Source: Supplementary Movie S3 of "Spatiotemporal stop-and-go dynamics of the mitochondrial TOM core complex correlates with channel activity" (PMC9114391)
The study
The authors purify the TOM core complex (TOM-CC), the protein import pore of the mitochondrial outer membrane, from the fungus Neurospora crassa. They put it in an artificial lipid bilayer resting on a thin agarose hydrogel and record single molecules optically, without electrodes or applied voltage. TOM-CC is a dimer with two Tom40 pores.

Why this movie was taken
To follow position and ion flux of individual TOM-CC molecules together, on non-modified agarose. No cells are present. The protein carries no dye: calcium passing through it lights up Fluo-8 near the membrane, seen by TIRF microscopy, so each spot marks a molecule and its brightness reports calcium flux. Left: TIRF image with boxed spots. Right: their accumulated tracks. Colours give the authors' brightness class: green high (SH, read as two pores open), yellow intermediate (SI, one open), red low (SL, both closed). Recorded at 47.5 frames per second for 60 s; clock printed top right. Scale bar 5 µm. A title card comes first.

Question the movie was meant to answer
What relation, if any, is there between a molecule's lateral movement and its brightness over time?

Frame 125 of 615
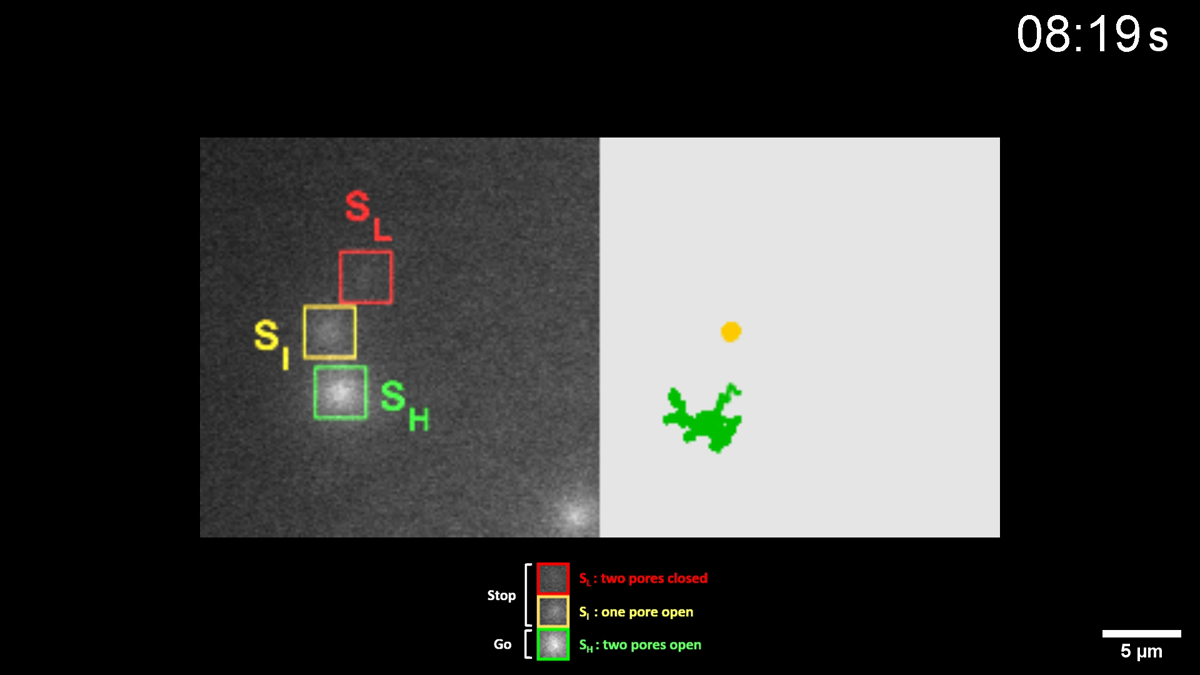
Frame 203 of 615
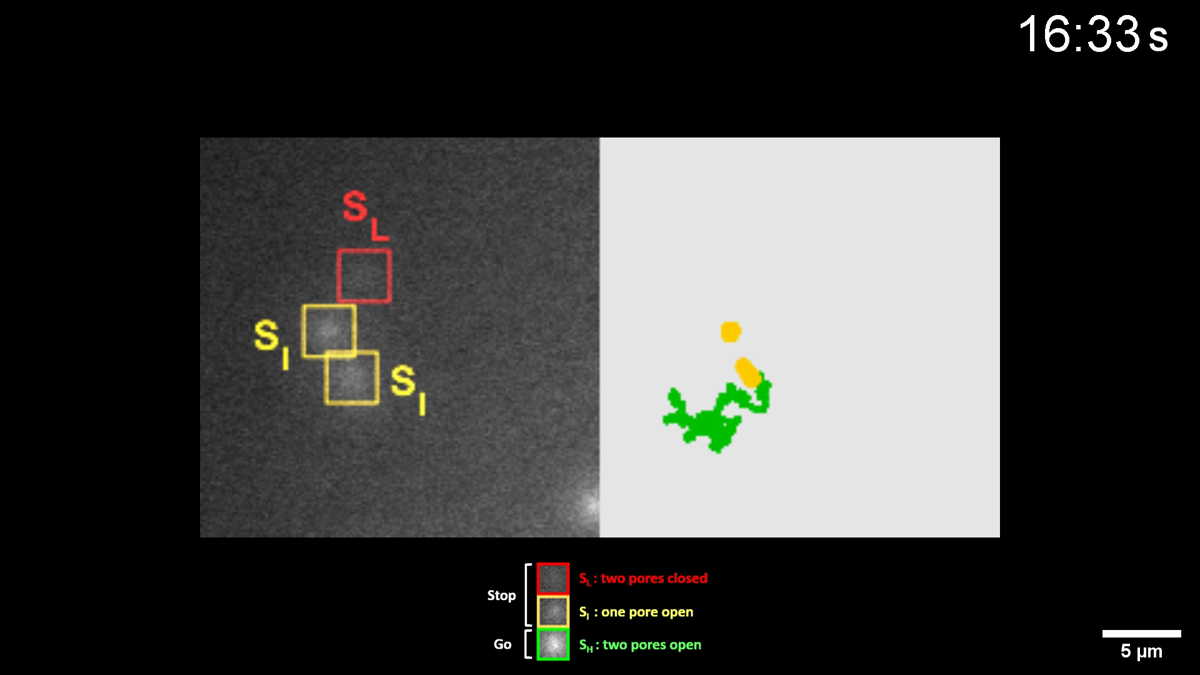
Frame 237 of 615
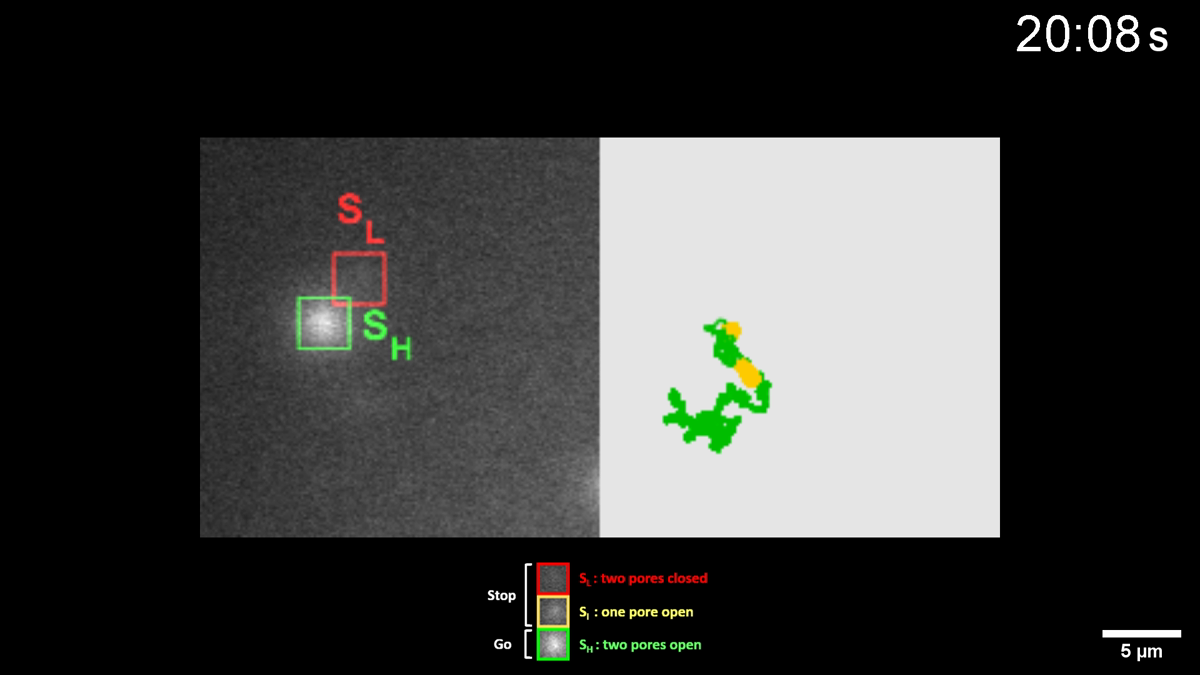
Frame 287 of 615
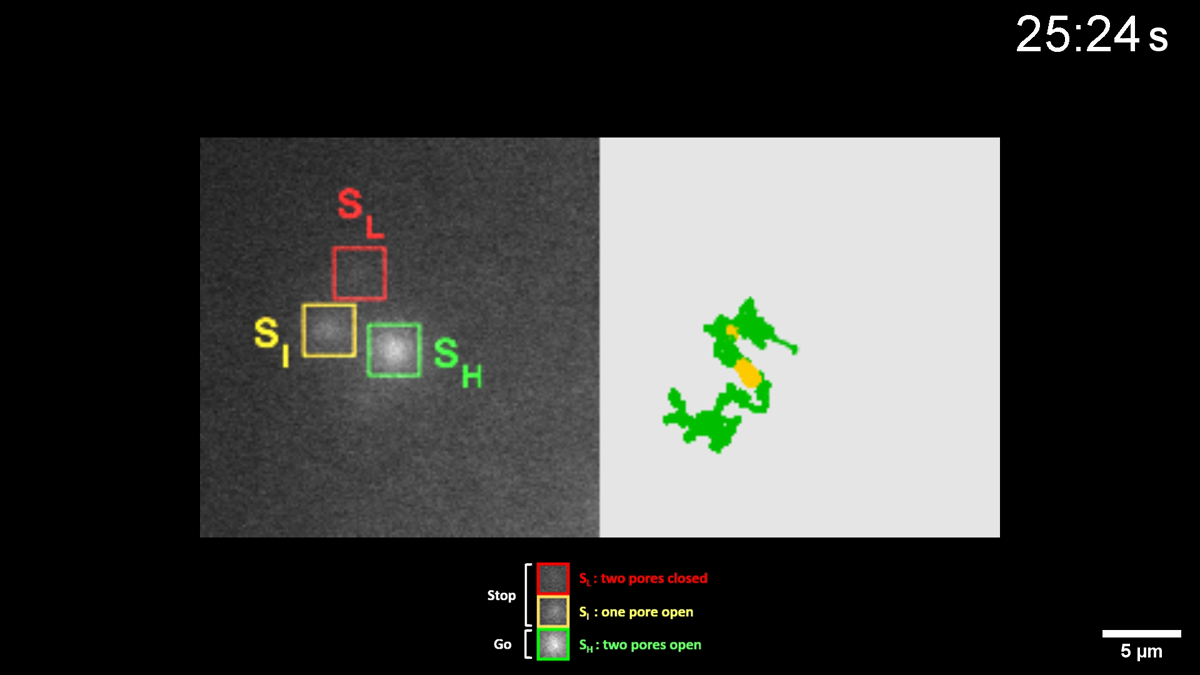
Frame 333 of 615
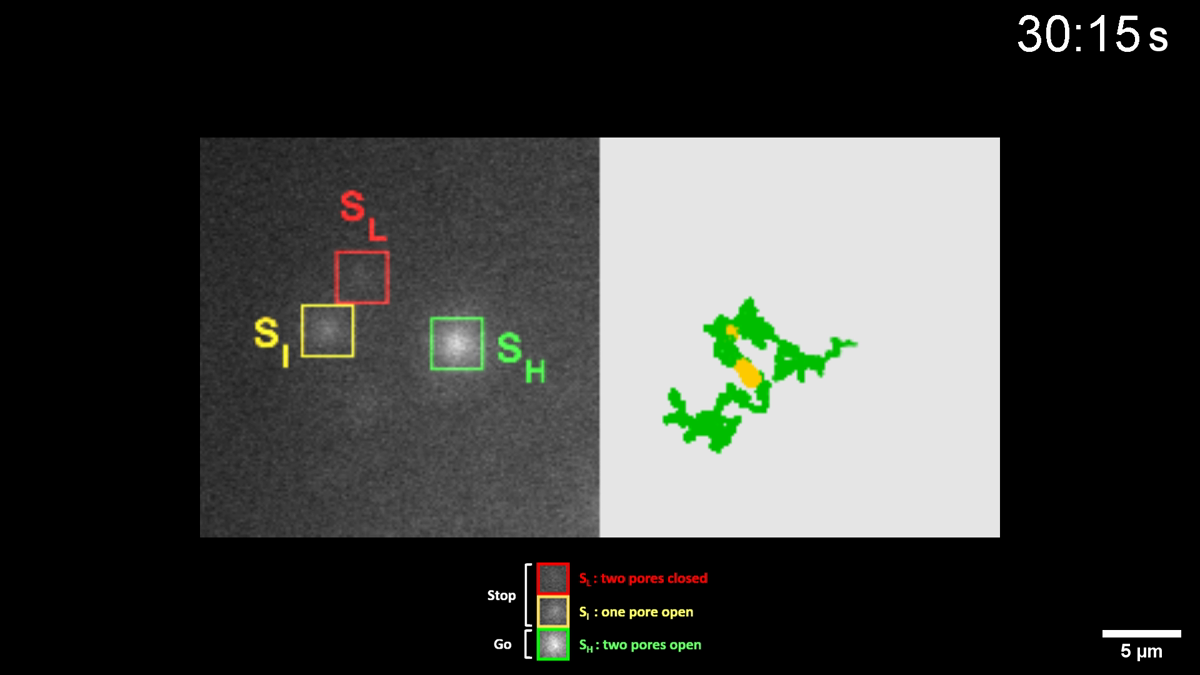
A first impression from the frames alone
Low-flux episodes seem to come in two kinds: brief closures while moving and long closures while held. Frames: the mobile dimer's dips and dark spells (about 2.6, 5.5, 9.5, 34, 35, 39, 45.3, 46, 51 and 59 s) last about 0.2 to 0.7 s, and most have ordinary steps on either side. Its one long SI episode (about 11 to 17 s, frames 151-207) is confined to about 0.2 µm apart from one spur. The neighbour is held and mainly SI for most of 54 s. No low-flux episode of the mobile dimer with a duration between about 0.7 and 5 s was noted. Inference: fast closures may be spontaneous thermal gating of Tom40, independent of arrest, while long ones need contact with the agarose. A single rule that stopping equals closing would then pool two processes. Few events, and dark molecules are poorly localised.

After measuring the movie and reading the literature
Brief and long pore closures: one broad spread
A mitochondrial import pore shows both blink-like and several-second drops in calcium flow, but other molecules in the same study have closures of in-between length and are held still during them, so length does not mark two kinds of closure.

The decisive tests, a dwell-time fit at full speed and a membrane that cannot touch the gel, could not be run. What follows rests on frames 0.21 s apart and a few molecules.

The question was whether the TOM core complex closes in two distinct ways: briefly while it drifts, or for seconds when the gel holds it.

The events are largely there. The one mobile dimer shows eight short drops in calcium signal, the longest 0.63-1.05 s, and one six-second intermediate episode in which its position varies by only 0.06 µm. The neighbour is held and mainly intermediate until about 54 s. Neighbours keep shining while the dimer goes dark, so this is not focus.

A clean division by duration fails. The empty interval between 0.7 and 5 s belongs to this molecule. In Movie S7, four intermediate episodes of 1.8 to 4.2 s, in three tracks, fall inside it, and four of four are held; two of them are in a crowded track where linking could err. In Movie S2 a moving molecule freezes within 2 px for 0.6-1.05 s, then moves on. The authors' Fig. S3 plots others of about two seconds.

Were the shortest closures made on the move? Displacement across all eight fits both diffusion (p = 0.27) and arrest (p = 0.41). Only three have consecutive dark samples. In one of three, around 51 s, a faint leak of light, about three times brighter than any matched empty control, travels 1.4 µm in 0.42 s. In the other two it shifts no more than the error of the fit allows or nearly so. Three of five single intermediate samples also lie between large steps, which leaves room for a fast process overlapping the slow one.

Calling this thermal gating of Tom40 goes too far. Isolated Tom40 dropped in 0 of 2,024 samples over six tracks, while about 6% of the dimer's samples outside its long episode are dips. That spontaneous closure needs the assembled complex is inference.

The source paper already holds most of this. Fig. 3 plots these two molecules at full speed; a reviewer objected that the signal sometimes changes while moving; the authors answered with spontaneous thermal change. I found no dwell-time fit in the passages read, and captions say dark molecules cannot be located. The 2025 simulation paper repeats that.

Verdict: real events, no support for two classes divided by duration. Whether fully closed dimers keep diffusing rests on one event and needs a dye on the protein.

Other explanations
1. Two processes with overlapping dwell times: fast spontaneous closure plus slower contact-driven closure. For: 1 of 3 testable SL spells moved in the dark; 3 of 5 single SI samples lie between large steps; two S7 track-2 SL runs of 0.43 and 1.28 s have net box shifts of 6.0 and 11.4 px, or 0.9 and 1.7 µm; brief SL dips occur in a molecule already held in SI; SL flicker in diffusing molecules on Ni-NTA (Fig. S10). Against: SL boxes are unreliable (S2 SL-SL steps 41.5 px² against 1.8 px² for SI-SI). Isolated Tom40 never fell below 60% of local median (0 of 2,024 samples), against about 6% dip samples for the mobile dimer outside its long episode, so gating of Tom40 alone is unlikely; a need for the dimer or Tom22 is inference. About 0.4 in this weaker form.

2. Every dip is a brief arrest. For: the 59 s dip, where bright positions before and after differ by 5 px; the authors' account of Movie S1. Against: the 51 s event. As a universal rule about 0.1; for some events likely.

3. Imaging artefact. Against: neighbours keep their brightness in the same frames; Tom40 spots do not blink. About 0.03.

4. Identity swap or fading calcium at 51 s. Against: last dark fit lies 4.6 px from the next bright fit; residual amplitude is steady (18.9, 21.1, 22.6). About 0.1-0.15.

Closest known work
PMC9114391 (source; passages, figures and supplements opened as listed). Same: long closures with arrest; spontaneous thermal closure offered for moving molecules. Differs: no dwell-time separation in the passages read; SL motion not measured.
PMC12648644 (opened, passages; 2025 simulations, source authors among its authors). Same: free versus Tom22-restrained TOM-CC, restraint favouring a narrower pore. Differs: microsecond simulations, no dwell times; it repeats that the SL position is undetected.
PMC10086847 (search hit only, not opened): optical single-channel recording of perfringolysin O in droplet bilayers.
Left as new: at most the one located, moving SL spell.

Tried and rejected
The pooled displacement test had no power. A first noise control for dim spots was biased by uneven background, and by it the dark spots did not exceed noise; it was replaced by position-matched empty frames plus injected spots. Authors' SL boxes were not trusted: frame 605's lies about 20 px from the residual light. Digitised S2 marker runs overlap and are coarse, so box states were used. Many single-frame red or yellow S7 boxes may be detection errors and were not used. Not run: dwell-time fit, gel-free membranes, protein-bound dye with calcium signal.

